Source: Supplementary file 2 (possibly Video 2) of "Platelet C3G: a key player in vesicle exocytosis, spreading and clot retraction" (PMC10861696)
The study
The authors test what C3G, an activator of the small GTPase Rap1, does in granule secretion, using mouse platelets and cultured PC12 cells with raised, hyperactive or silenced C3G.

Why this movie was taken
It most likely belongs to the PC12 secretion experiments, filmed live by TIRF microscopy, which lights only the zone next to the coverslip. Red is probably NPY-tdOrange, a cargo marker of dense-core vesicles; VAMP2-pHmScarlet, a pH-sensitive reporter of vesicle docking and fusion, is also possible. In these experiments cells were stimulated with high KCl (56 mM) at 37 °C. The file has no informative caption, so the marker, the PC12 clone (control, C3G-wt, hyperactive C3G-Y554H or C3G-silenced) and the moment of stimulation are unsure. Single panel, 41 frames. The methods give one image every 0.3 s for these experiments, but no clock or scale bar is visible.

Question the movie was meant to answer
How does the signal of individual labelled vesicles near the plasma membrane behave over time, and when and where do any changes occur?

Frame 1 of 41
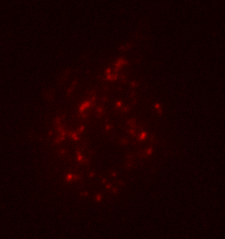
The cell, most likely a single PC12 cell, holds part of its store of dense-core vesicles against the membrane that faces the coverslip. In neuroendocrine cells these vesicles carry catecholamines and peptides such as NPY. They pass through cortical actin, tether, dock, and are primed as VAMP2 on the vesicle pairs with syntaxin-1 and SNAP-25. High KCl depolarises the cell, calcium channels open, and synaptotagmin triggers fusion. C3G activates Rap1, which can influence actin and adhesion, so the experiment asks whether it alters vesicle delivery, docking or release.

Here a few dozen vesicles or vesicle groups lie within the evanescent field, unevenly spread over the footprint. Compact, bright spots are probably single vesicles close to the membrane; fainter, blurred ones probably sit deeper or carry less marker. The elongated patches are too large for one dense-core vesicle and are probably clusters, or endosomal or Golgi-derived compartments. Sparse signal in the lower centre suggests few vesicles there, or membrane lifted from the glass.

If the marker is NPY-tdOrange, these spots are cargo still held inside. VAMP2-pHmScarlet would also show intact vesicles near the membrane, because in other cells it reports docking as well as fusion (PMC7930027), so visible spots alone do not identify the marker. One frame cannot show fusion, or whether KCl has been added.

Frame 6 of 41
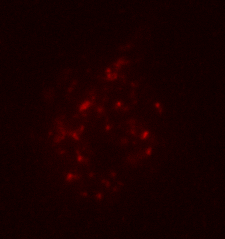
The vesicle population is mostly held in place over this interval, about 1.5 s if the 0.3 s rate applies. Most bright spots, including the isolated central ones, keep their positions, as expected for vesicles tethered or docked at the membrane or caged in cortical actin.

A few are looser. The brightest vesicle or pair near the right edge of the footprint creeps outward in small steps, and two faint vesicles in the lower group draw closer together. Such short, slow shifts suggest jostling within the actin mesh or on a flexible tether; a motor-driven run along a microtubule would usually carry a vesicle farther in this time. The hazy signal inside the lower right edge spreads and loses its detail, probably as deeper compartments move or change height in the evanescent field.

Several spots dim slightly without an abrupt loss or a flash with a spreading cloud, so bleaching or small axial movements explain this better than release. No clear fusion is visible, and nothing yet marks the arrival of KCl.

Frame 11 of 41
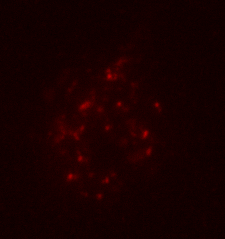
A few vesicles appear to settle closer to the plasma membrane while most of the population stays anchored. In the lower group, one member of the loose pair shifts a short way toward the cell centre, then becomes brighter and more compact over about three frames and stays that way. A vesicle at the base of the upper cluster also brightens and holds its gain. TIRF excitation falls off steeply with depth, so a small approach, probably through a gap in cortical actin, could produce this. That fits tethering or early docking, although sideways merging of neighbours' signals could contribute.

Two faint vesicles beside the lower pair fade gradually, more like retreat from the membrane or bleaching than release. With NPY-tdOrange, fusion would typically give a brief flare or sudden cargo loss; with VAMP2-pHmScarlet, an abrupt flash that spreads. Neither is evident, so these look like exchanges near the membrane, with no sign of a synchronised secretory response.

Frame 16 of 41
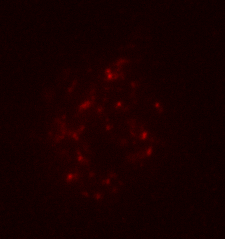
The vesicles near the membrane keep exchanging small positions and depths, with no sign of coordinated release. The lower-group vesicle that had brightened loses part of its signal over several frames and shifts slightly toward the cell edge, so its apparent approach now looks temporary rather than a step to stable docking. Just below it, one of the two faint vesicles that had faded becomes distinct again in the same place. A small retreat and return would explain this, whereas bleaching or cargo release would not reverse.

Near the right edge, the brightest vesicle or pair, which had crept outward earlier, moves a short way back along the edge and inward. This reversal fits confined motion on a tether or within an actin cage better than directed transport. In the upper cluster the basal vesicle fluctuates but keeps its raised signal, consistent with a position close to the membrane.

The dimming of the lower of the two central vesicles and of the lowest vesicle, without a flash or spreading cloud, favours bleaching or slight retreat over fusion. Nothing yet indicates a response to KCl.

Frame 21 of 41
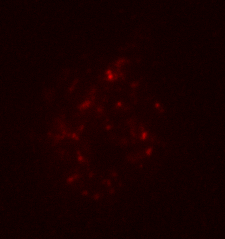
The cell still seems to be moving vesicles around near the membrane rather than releasing them. The clearest loss is in the bright vesicle at the lower left margin, which drops by about 40%, fastest over two frames (about 0.6 s at the assumed rate). As it dims it shifts along the margin toward the lowest vesicle, and its signal, drawn out toward the cell interior, merges with that of a fainter neighbour. No flare or spreading cloud appears and much of the signal stays, so a partial retreat with sideways movement, or a change in how two vesicles overlap, is more likely than full fusion. Partial cargo release cannot be excluded, because in insulin-secreting cells a similar cargo marker, NPY-td-mOrange2, is sometimes released without a flash (PMC4474633).

In the lower group, the faint vesicles shift a short way and trade brightness, as expected for loose tethering in the actin cortex. A small, faint vesicle becomes clearer inside the lower right edge, probably arriving from slightly deeper. In the upper cluster, both vesicles brighten a little and drift slightly closer while most of the cell fades, so they are probably approaching the membrane. The isolated central vesicles stay put, and a synchronised KCl response is still not evident.

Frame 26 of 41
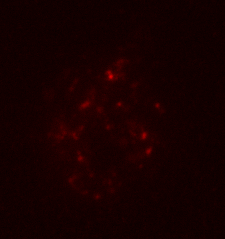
One vesicle moves against the general fading: the inner, basal vesicle of the upper cluster gains signal until it is the brightest spot in the cell, about 2.5 times its level before it first brightened. A gain this slow, built up over seconds without an abrupt step, probably reflects a further approach to the membrane rather than the sudden flash of an opening fusion pore. Its outer partner stays beside it, still resolved.

At the lower left margin, the vesicle that had dimmed holds a compact remnant for most of the interval and then drops again at its end. A faint curved shape appears around it, reaching toward the cell interior and then along the margin. An arc that persists for several frames is unlike a cargo cloud, which would normally spread and vanish. It is more likely a partly retreated vesicle overlapping dim neighbours, or an irregular endosomal compartment, although partial cargo release still cannot be excluded.

Close by, the lowest vesicle becomes slightly brighter and more compact while its left-hand neighbour fades and blurs, probably because they move to different depths in the evanescent field. The small newcomer inside the lower right edge persists and the central vesicles hold position, so there is still no sign of a cell-wide secretory response.

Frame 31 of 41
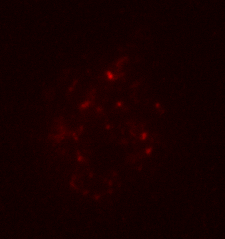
The two vesicles of the upper cluster draw close enough that their signals merge. They are separate spots for the first two frames, then become one elongated spot from about the middle of the interval, mainly because the outer vesicle slides toward the inner one. The inner vesicle stays the brightest spot in the cell until it loses about a fifth of its signal in the last frame. No abrupt flash or cloud appears, so a short slide, probably on a flexible tether or with local actin movement, explains the merging better than fusion with the plasma membrane. Vesicle-to-vesicle fusion cannot be judged at this resolution.

At the lower margin, the lowest vesicle gives back the brightness it had gained, so that approach to the membrane looks temporary. The small newcomer inside the lower right edge shifts outward and starts to weaken, which suggests it is loosely held. The curved structure at the lower left persists, but its brightest part dims and shifts along the arc, which further weakens the idea of a dispersing cargo cloud. The isolated central vesicles stay anchored, and no cell-wide release is evident.

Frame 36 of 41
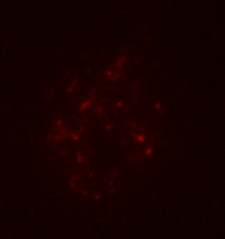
The upper cluster gives the best candidate so far for a single-vesicle loss. Its inner member, which had just begun to dim, loses nearly all its remaining signal within about three frames (under 1 s at the assumed rate), with little sideways movement. That leaves the outer vesicle as a single spot beside dim haze. If the marker is NPY-tdOrange, cargo release could produce such a drop. No flare or expanding cloud accompanies it, and the haze was already there, but a closely related marker, NPY-td-mOrange2, also shows release without a flash in insulin-secreting cells (PMC4474633), and at 0.3 s per frame a brief one could be missed. A quick retreat from the membrane fits equally well.

Elsewhere, vesicles keep entering and leaving the evanescent field. A compact spot emerges around mid-interval at the upper end of the hazy left-hand compartment and sharpens, probably a vesicle rising toward the membrane, while the small newcomer inside the lower right edge fades almost completely. Near the right edge, the bright vesicle starts to slide inward and becomes rounder, while the central vesicles stay anchored. Gains and losses remain local and unsynchronised, so no cell-wide KCl response is evident.

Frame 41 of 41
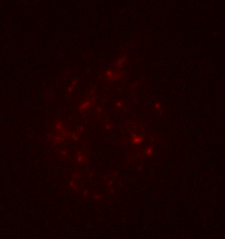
The cell ends the movie still shuffling vesicles near the membrane. The brightest vesicle, near the right edge, continues the inward slide noted earlier, moving roughly its own width toward the cell interior. Its signal stretches into a bar joined to a faint strand that already lay on its inner side, and it stays bright. Cargo release should have cost it signal, so it has more likely moved against this dim neighbour, or it is a small cluster whose members are shifting apart.

At the inner side of the hazy left-hand compartment, a vesicle that had briefly brightened falls back to slightly below its earlier level within a few frames. A short approach and retreat explains this better than release. The recent arrival at that compartment's upper end slips back toward it and blurs slightly, so it probably had not docked stably. A faint spot sharpens just below the compartment. Another returns at the lower right edge, close to where the earlier newcomer faded, so it is probably the same vesicle rising back into the evanescent field.

Over about 12 s at the assumed rate, anchored and loosely held vesicles coexist, with no unambiguous fusion or synchronised KCl response. Without the clone or stimulation time, this cannot reveal C3G's effect.

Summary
A neuroendocrine cell holds dense-core vesicles near its plasma membrane through cortical actin and tethers. It docks and primes some of them, then releases cargo when calcium triggers SNARE-driven fusion. Here the cell, probably a PC12 cell, mostly keeps its vesicles in place while a minority changes position or depth; times assume 0.3 s per frame. By about 3 s, vesicles in the upper cluster and lower group brighten, probably by approaching the membrane. The lower one is fading by 4.5 s, but the upper one keeps gaining until it is the brightest in the cell at about 7–9 s. Its partner then slides against it, and it loses nearly all its signal between about 9 and 10 s. The bright lower-left vesicle drops fastest at about 5.5–6 s and leaves a persistent curved structure. The brightest right-hand vesicle creeps outward, returns, then slides inward from about 9.5 s. Isolated central vesicles barely move. Overall signal declines slowly, by a little over a third, probably through bleaching and local retreat, without synchronised secretion.

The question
The movie answers this partly. Most labelled vesicles persist in place and dim slowly, as the central ones show from frame 1 to 41. Changes are local and unsynchronised: gains in the upper cluster and lower group (frames 6–11), loss at the lower left (16–28), a long gain and then quick loss in the upper cluster (7–34), and rearrangement at the right and beside the left-hand compartment (33–41). A few vesicles fade and return, which points to movement in depth. The upper-cluster loss is the best release candidate. It lacks a flare or spreading cloud, but a similar cargo marker, NPY-td-mOrange2, can be released without a flash in insulin-secreting cells (PMC4474633), so release and retreat remain equally plausible. Docking, fusion and C3G's effect cannot be established because marker, clone and stimulation time are unknown.

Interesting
First, the right-hand vesicle or cluster reverses direction and later slides inward (frames 1–41), while central vesicles stay fixed. The motion is clear; probably their tethers or actin cages differ. Tracking vesicles with labelled actin and microtubules, then perturbing each, would test this.

Second, the inner upper-cluster vesicle more than doubles in brightness over about 5 s (frames 7–24), stays bright, then vanishes within about four frames (30–34). The slow gain suggests a long approach to the membrane, and the fast end suggests either release or sudden undocking. My confidence is high for the sequence, low for its cause. A pH-sensitive cargo marker with faster, alternating TIRF and widefield imaging would separate the two.

Third, a vesicle-poor zone persists in the lower centre of the footprint. It could reflect raised membrane, dense actin or few docking sites. The sparse signal is clear, its cause unknown. A membrane dye or interference reflection would measure contact with the glass, and labelled actin and syntaxin-1 would test the other explanations.

